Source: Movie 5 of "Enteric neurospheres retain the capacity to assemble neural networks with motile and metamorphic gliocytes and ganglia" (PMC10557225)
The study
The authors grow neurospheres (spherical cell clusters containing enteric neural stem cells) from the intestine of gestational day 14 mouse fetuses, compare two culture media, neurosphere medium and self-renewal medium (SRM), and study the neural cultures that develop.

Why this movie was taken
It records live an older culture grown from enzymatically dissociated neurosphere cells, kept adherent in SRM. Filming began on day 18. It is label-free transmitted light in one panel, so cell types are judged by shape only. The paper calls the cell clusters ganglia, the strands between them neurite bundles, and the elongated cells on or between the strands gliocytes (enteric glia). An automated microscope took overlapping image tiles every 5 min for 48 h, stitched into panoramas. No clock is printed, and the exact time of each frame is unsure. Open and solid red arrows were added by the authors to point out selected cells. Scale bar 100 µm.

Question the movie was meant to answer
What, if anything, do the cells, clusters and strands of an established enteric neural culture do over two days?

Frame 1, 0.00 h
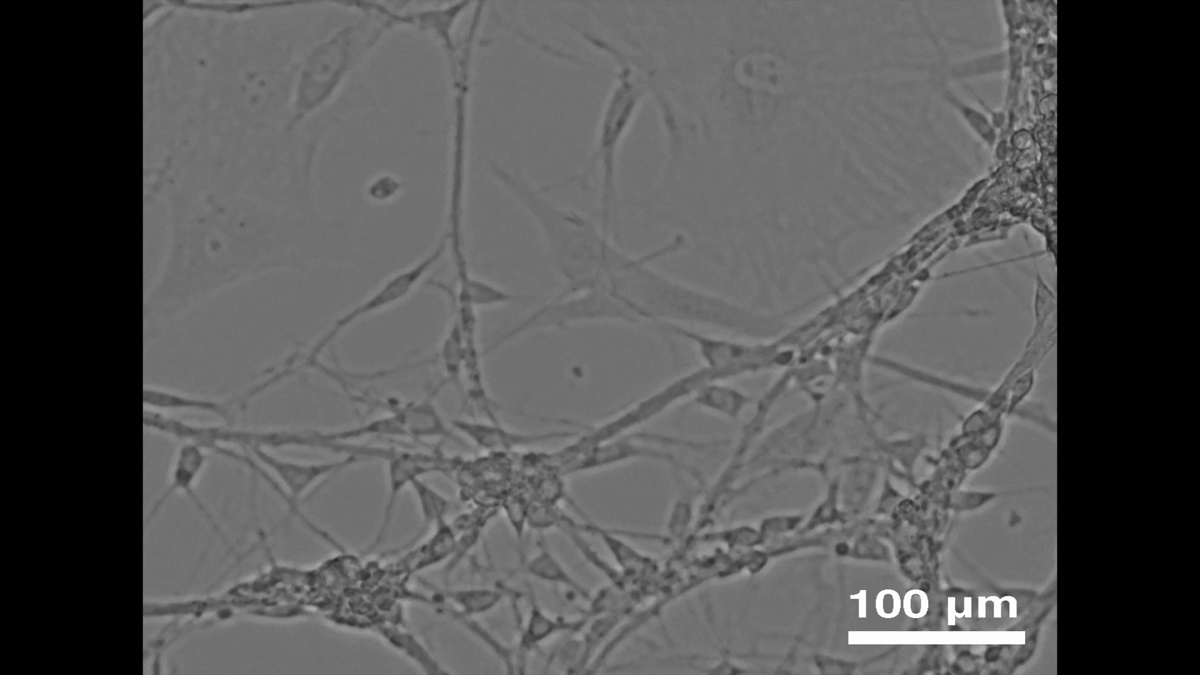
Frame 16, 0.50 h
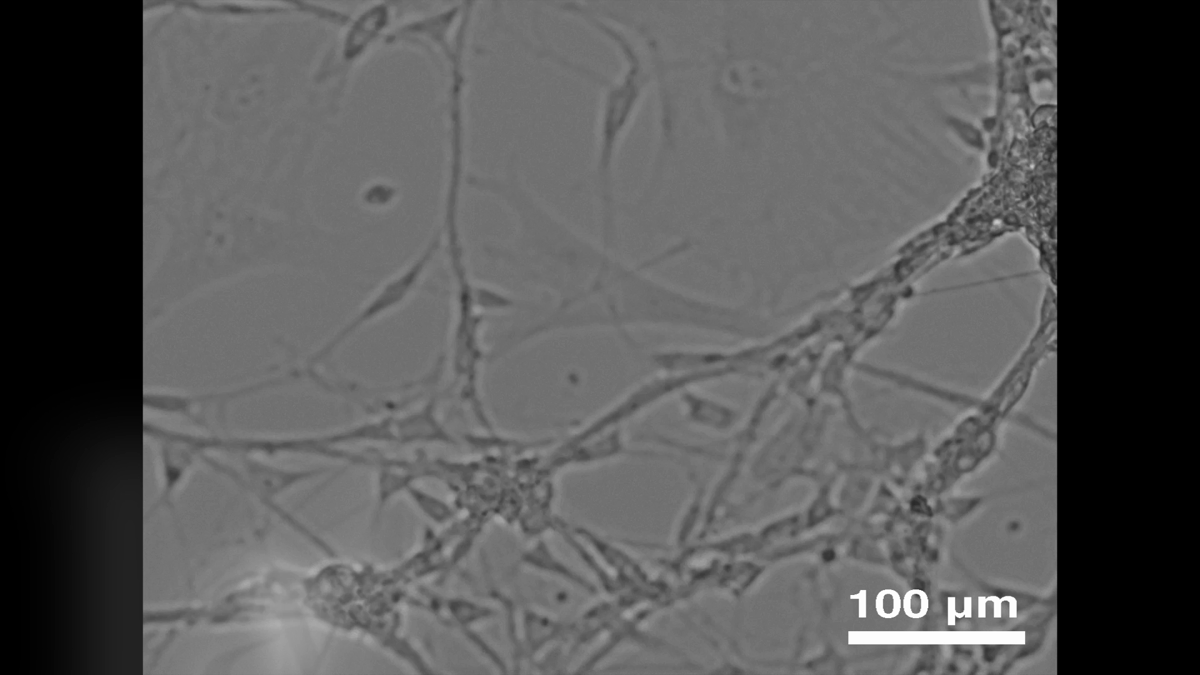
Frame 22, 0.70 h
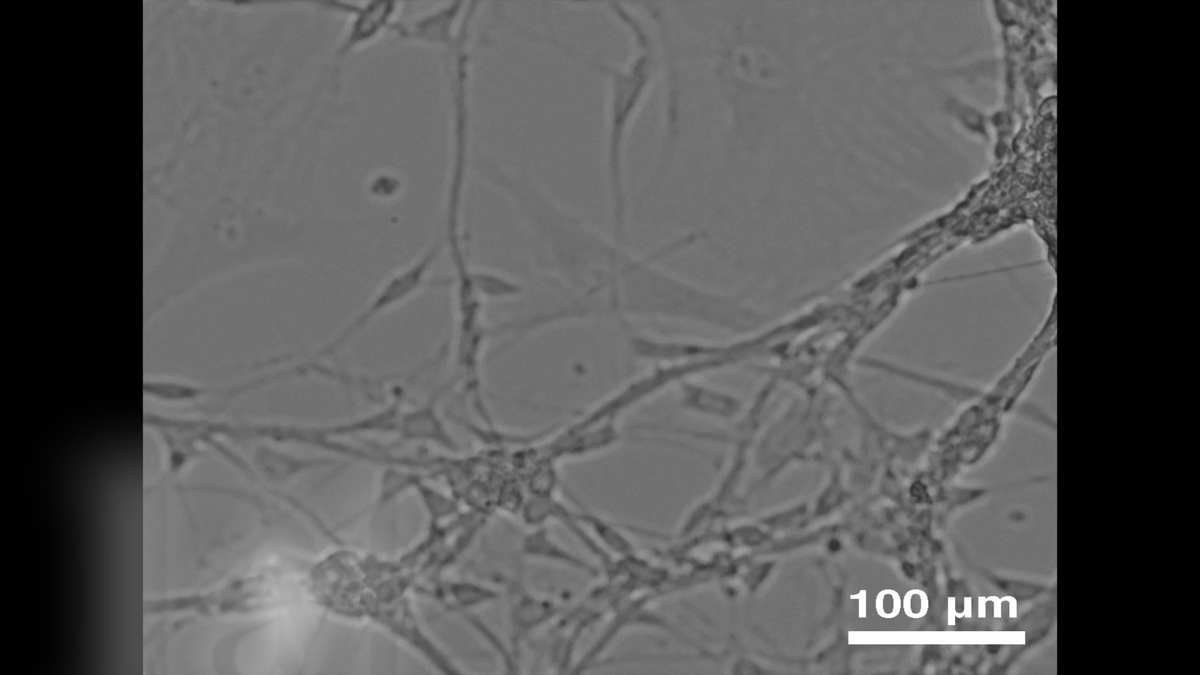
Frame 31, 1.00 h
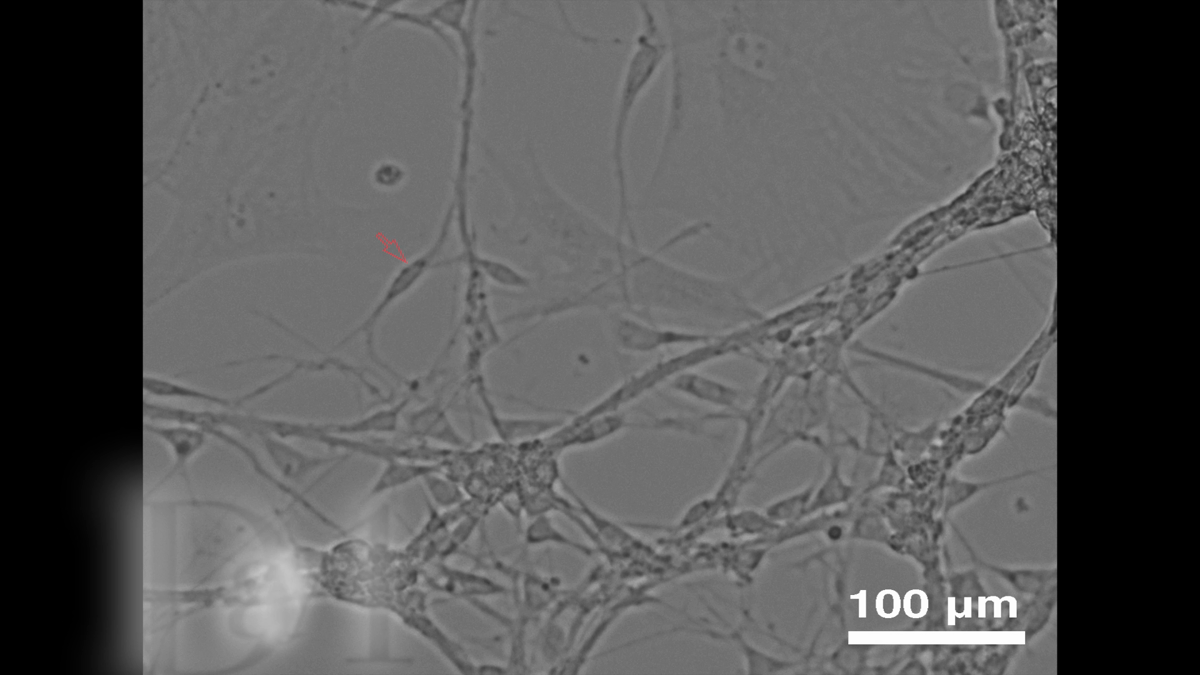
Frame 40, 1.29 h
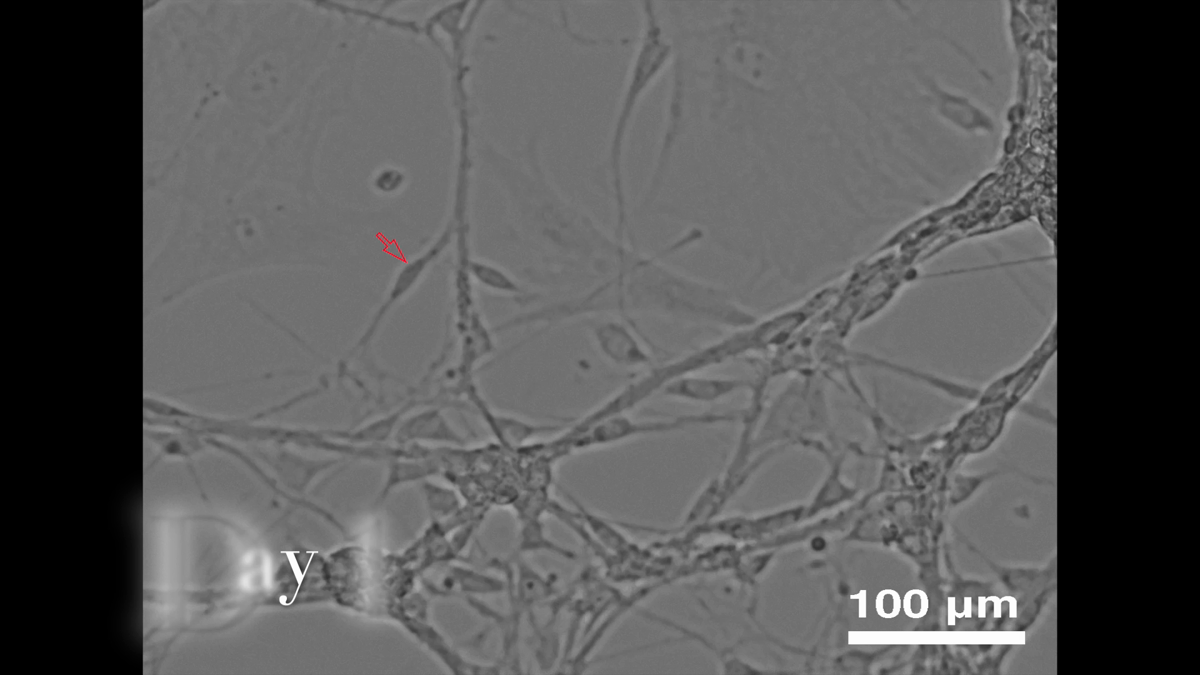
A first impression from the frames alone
Separate ganglia are drawn together and become compact, smooth bodies. Frames: the central ganglion and its neighbour start roughly 105 µm apart centre to centre and end pressed together. The lowest ganglion is indistinct early, is a smooth round body by about 20-25 h, and ends beside them. Their connecting bundles persist throughout. Established: enteric neural cells aggregate through adhesion and traction in culture. Inference: whole ganglia may be reeled in along tensed bundles, so the plexus in an established culture is still coarsening. Cells leaving one cluster for another would be an alternative, but the ganglia keep their identity.

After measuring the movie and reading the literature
Some gut nerve-cell clusters gather in culture
Over two days in a dish, three clusters of mouse gut nerve cells moved next to one another, as the paper itself reports, but they did not merge, and a fourth cluster on the same network did not clearly join them.

No perturbation can be run on this movie, so the cause of the movement is untested, and two measurements count against the first reader's mechanism. First, a fourth cluster joined to the central ganglion by a thick straight strand shows no net approach: 219 µm early on day 1, 237 µm midway, 212 µm at the end. Second, although the strands to the left of the ganglia come together (82-85 to 27-34 µm), their step-by-step closing does not track the step-by-step approach of the ganglia (rho -0.45, p 0.08, 16 steps). That both fall with time (rho 0.90) proves nothing.

What is seen is narrower but real. Within the named trio, 3 of 3 pairs move together, in one field. Left and central go from 112 to 54 µm by about 17 h and end at 44 µm; the lowest stays about 115 µm from the central one until about 36 h and ends at 74 µm. Over all four trackable clusters, 3 of 6 pairs approach strongly, 1 weakly and 2 not at all. Drift and vertical jumps exist, but a pair of specks keeps 57.5 ± 1.9 µm apart, so the approach is not an imaging fault.

Two of the reader's details change. The lowest ganglion is not seen condensing; it mostly lies beneath the frame at first and enters already packed. The bodies become rounder but lobed, and 0 of 3 pairs fuses (by eye).

The best account is local coarsening: some neighbouring clusters rearrange as whole bodies and round up by adhesion. Tension-driven gathering is known in locust neurons and proposed for hippocampal cells; linked human clusters fuse gradually and stay mobile. Here, passive reeling-in is only one option (about 0.3). Active movement of the clusters fits at least as well: most of the first 15 h of travel is by the left ganglion, and the two free spheres of Movie 2 meet without visible strands.

The source paper already says it: motile ganglia in the title, ganglia that may migrate along neurite bundles and fuse, written about this movie, and Fig. 1F showing clusters drawing together over days 6-9. Figs 3, 4, 5 and 6 add no motion data. What remains is a set of distances, one cluster that does not join, and one pair that stays in contact for about 22 h without fusing. That last point is a hint from one pair against one pair. I score it low.

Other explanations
1. Active migration of clusters along strands (authors' wording). For: in 0-15 h the left ganglion does most of the travel; the fourth cluster stays; free spheres in Movie 2 move without strands. Against: no direct test separates it from pulling. About 0.45 as main driver; compatible with coarsening.
2. Drift, stitching or scale artefact. Against: pair distances ignore common drift, speck pair constant on day 1, and right-central returns to its starting value, which a scale change would not give. Below 0.03 for the approach. Framing does explain the early 'indistinct' lowest ganglion (0.85).
3. Cells streaming between clusters. For: single cells come and go, and nuclei cannot be counted. Against: outlines translate intact. About 0.1 as main cause.
4. Network retraction in an ageing culture as flat cells leave. For: few flat cells remain late. Against: no general shrinkage, since 2 of 6 pairs show no net approach. About 0.1 contributor.
5. Focus change making bodies look compact. Partly true across the day join; rounding is visible late on day 1.

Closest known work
Nearest: PMC10557225 (opened, source): same movie and event in words; left over are only the distances, the non-approaching fourth cluster and contact without fusion.
PMC9581577 (opened, passages): human iPSC neuronal cultures, small clusters gradually fuse, stay mobile, linked by strands; central neurons.
PMC3904852 (opened, passages): locust neurons, neurite tension pulls clusters and parallel neurites fuse; other species, mechanism modelled.
PMC3222678 (opened, passages): rat hippocampal clustering correlates with fasciculation, tension proposed; patterned surfaces.
PMC5478281 (opened, passages): axon networks coarsen by zippering, tested by manipulation; axons, not ganglia.
PMC8222382 (opened, passages): fetal mouse gut clusters coalesce over up to 3 days; same lineage, in tissue.
PMC4448751 (opened, passages): enteric cell adhesion and aggregation; explains rounding, not whole-ganglion travel.
PMC9496868 (opened, passages): same group and media; no ganglion motion in the passages returned.

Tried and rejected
Texture mean-shift tracking failed: the central tracker jumped to the left ganglion. Phase correlation missed slow horizontal drift. Speck tracks 'dot1f' (after about frame 530) and 'dotD2b' (before about frame 1000) were lost. On day 2 the speck moves opposite to two ganglia and cannot be shown to be fixed, so no absolute motion is claimed there. First automatic strand-gap measure failed (threshold too strict); the second worked but its change-by-change test went against a coupling. My earlier reading that left strands closed 'from 90 to 20 µm' was by eye; the measured values are 82-85 to 27-34 µm over frames 121-724. My earlier argument that the timing of strand closing supports tension is withdrawn.

